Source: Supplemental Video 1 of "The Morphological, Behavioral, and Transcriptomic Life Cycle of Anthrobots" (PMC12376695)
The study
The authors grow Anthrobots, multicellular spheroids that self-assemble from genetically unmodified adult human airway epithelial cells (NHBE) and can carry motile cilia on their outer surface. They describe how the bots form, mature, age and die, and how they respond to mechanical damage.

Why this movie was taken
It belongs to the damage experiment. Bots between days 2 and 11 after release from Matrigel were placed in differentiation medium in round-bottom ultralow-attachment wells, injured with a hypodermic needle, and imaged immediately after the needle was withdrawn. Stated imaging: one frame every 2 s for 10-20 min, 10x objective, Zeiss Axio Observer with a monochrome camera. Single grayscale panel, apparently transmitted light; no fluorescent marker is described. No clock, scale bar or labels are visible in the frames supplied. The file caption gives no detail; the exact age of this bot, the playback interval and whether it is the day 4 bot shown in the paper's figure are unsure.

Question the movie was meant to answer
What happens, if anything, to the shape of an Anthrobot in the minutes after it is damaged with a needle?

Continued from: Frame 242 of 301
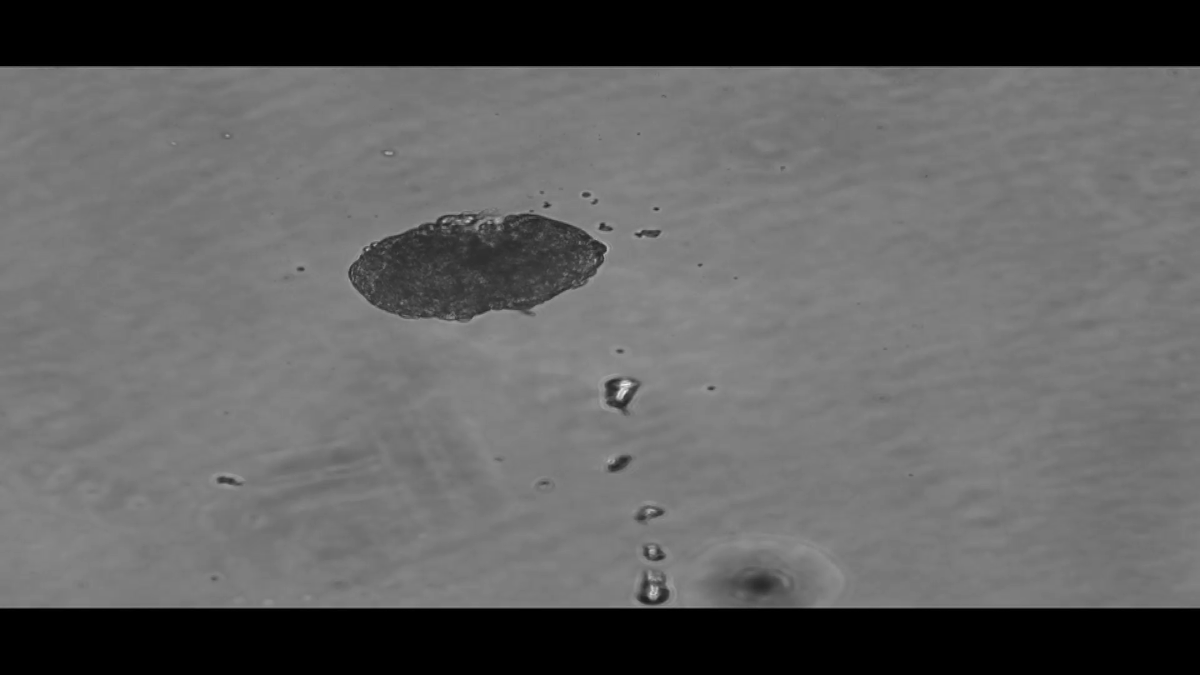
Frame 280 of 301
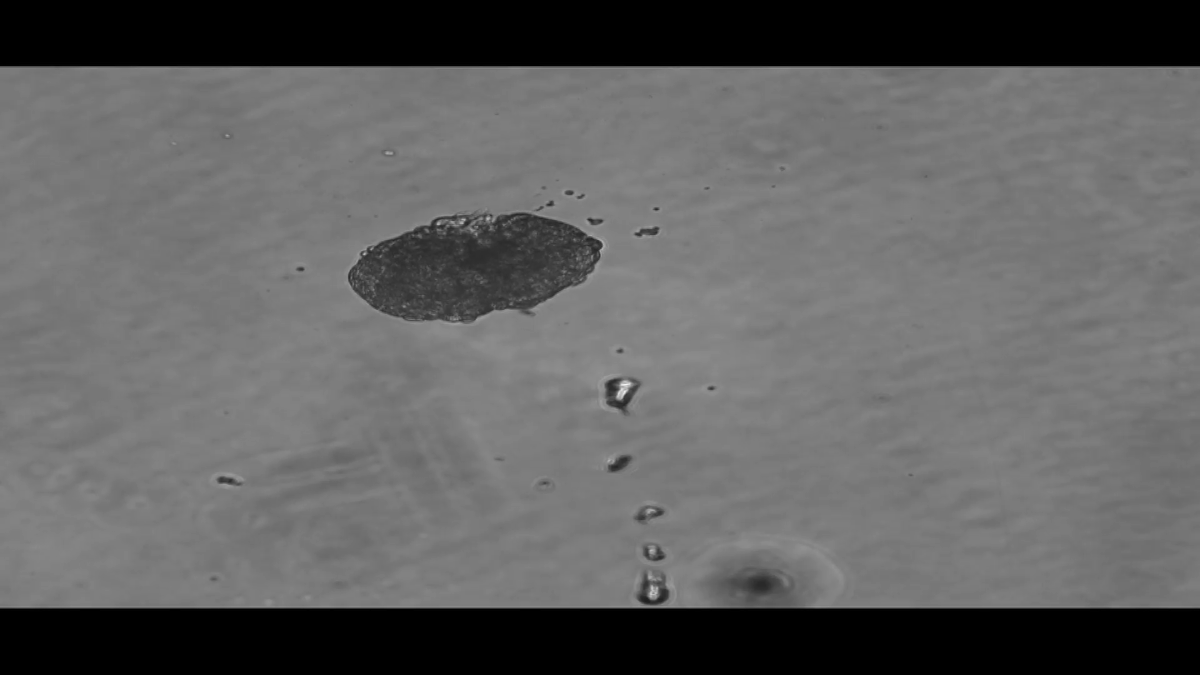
The bot keeps its wound near the plateau while its trailing end eases further toward the wound side, by nearly 4° and mostly early in the interval. Over about 76 s (at one 2 s acquisition per frame), the lips come only 1-2% closer and body length is unchanged, so the lobes are still settling together, but very slowly. Loose cells crowd the pale patch slightly more, although it stays paler than the wall around it. Adhesion is maintaining the partly closed shape, without visible sealing.

Around mid-interval, a thin piece emerges along the opposite lip's outer margin and moves clear of it. The tissue may be shedding a torn cell or mucus, but loose debris sliding out from beneath it would look the same.

A particle beyond the trailing tip streams toward the wound side by more than half a body length, while the small pair creeps back toward the bot. The nearby piece that came off the trailing margin also edges along the wound side, so the slow inward current is broader than I described. Its driver, cilia or background circulation, remains unresolved.

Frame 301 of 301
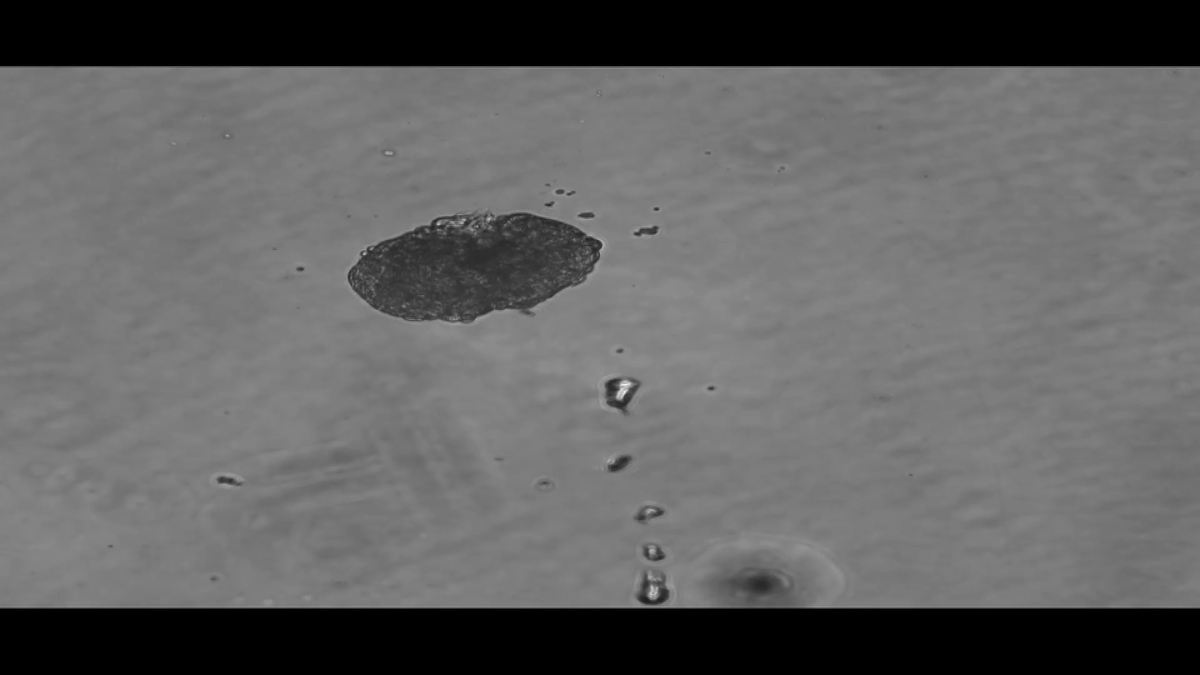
The Anthrobot ends the movie still on its closure plateau. Over these roughly 42 s (at one 2 s acquisition per frame), the loose cells, the pale patch and the opposite lip keep their spacing, and the body neither travels nor turns beyond jitter. The C-shaped wound has become a near-oval margin within about ten minutes, mostly in the first seven. From about one minute on, the two lobes have folded together by some 12° and their lips have come about a fifth closer, while the body lost only about 4% of its length, so rolling alone does not explain the recovery. That is too fast for cell division to contribute much, and fits edge contraction plus readhesion or slow elastic return. The patch still looks thin and loosely packed, so a restored outline is not yet proof of a resealed epithelium.

The thin piece that left the lip drifts steadily outward, as does a particle beyond the trailing tip, so it is free debris; its origin stays unknown. The small pair and the piece nearest the trailing tip instead creep along the wound side. This slow current persists while the bot is still, but cannot distinguish surviving cilia from background circulation.

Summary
An Anthrobot is a closed ball of airway epithelium, probably held together by cadherin junctions and actomyosin tension. Here it opens with a needle wound, C-shaped and edged by torn cells (frame 1; times assume 2 s per frame). In the first minute or so it turns about 100°, quickly at first and then more slowly. The picture is stretched about 1.8-fold along one axis, so its apparent lengthening is not recoil: its true length hardly changes and the gap stays as deep. Closure then begins. The two lobes fold together by about 12° and their lips come about a fifth closer, fastest between about 1 and 3.5 min and ever more slowly after that. The notch in the outline shrinks from about a tenth of body area to about a fortieth. A cleft beside one lip reappears near 6 min, without the lobes parting, and refills by 6.7 min. From about 7 to 10 min the outline nearly plateaus, with a pale, loose patch remaining. Edge contraction, readhesion, tissue surface tension and elastic return from the needle's push are all candidates; cell division is too slow to contribute much. The bot also travels, mostly between 3.5 and 7 min, then stalls.

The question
This movie largely answers it for one bot. After injury the Anthrobot stays in one piece and, within about ten minutes, changes from an open C to a near-oval body. Frame 1 shows the deep gap, frame 66 the first narrowing, frame 166 a nearly continuous margin, and frames 216 and 301 the stable end state. The lobes really approach each other: their lips close by about a fifth while body length falls only about 4%, more than turning or rolling would produce. Frame 179 shows the cleft reopening among the loose cells, so recovery at the surface is not smooth. Overlap in one projection still limits what can be said about the pocket's filling, and the pale patch leaves epithelial sealing unproven. One bot, without an uninjured control, cannot show how general this is.

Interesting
First, loose, torn cells stay with the wound and appear to bridge it, as a patch that remains pale while the outline recovers. Shape may recover before the barrier does. Confidence is moderate; overlap could mimic bridging. Membrane-labelled confocal stacks, ZO-1 staining and dextran exclusion would test it.

Second, the lobes close together in a smoothly slowing curve, like a deformed viscoelastic body relaxing. Tissue pried apart by the needle could return this way passively, or contraction could meet growing resistance. Wounds made in cultured cells close orders of magnitude more slowly than the fastest known epithelium [PMC5735930], so passive return deserves a test. Confidence in the slowing curve is high, in its cause low. Live actin and myosin imaging in a held bot, with blebbistatin or E-cadherin blockade, and a fixed or energy-depleted bot cut the same way would separate them.

Third, the wounded bot travels partly against a stream of particles, then stalls while that stream bends around it and a few pieces creep toward the wound side. Surviving cilia might drive this, or background flow might. Its pace is slow beside the 5-50 µm per second reported for motile Anthrobots, about half of which never move [PMC10811512]. Confidence is low. High-speed cilia imaging, bead tracking at known depth, a ciliary dynein inhibitor and an empty or fixed-bot well would decide.

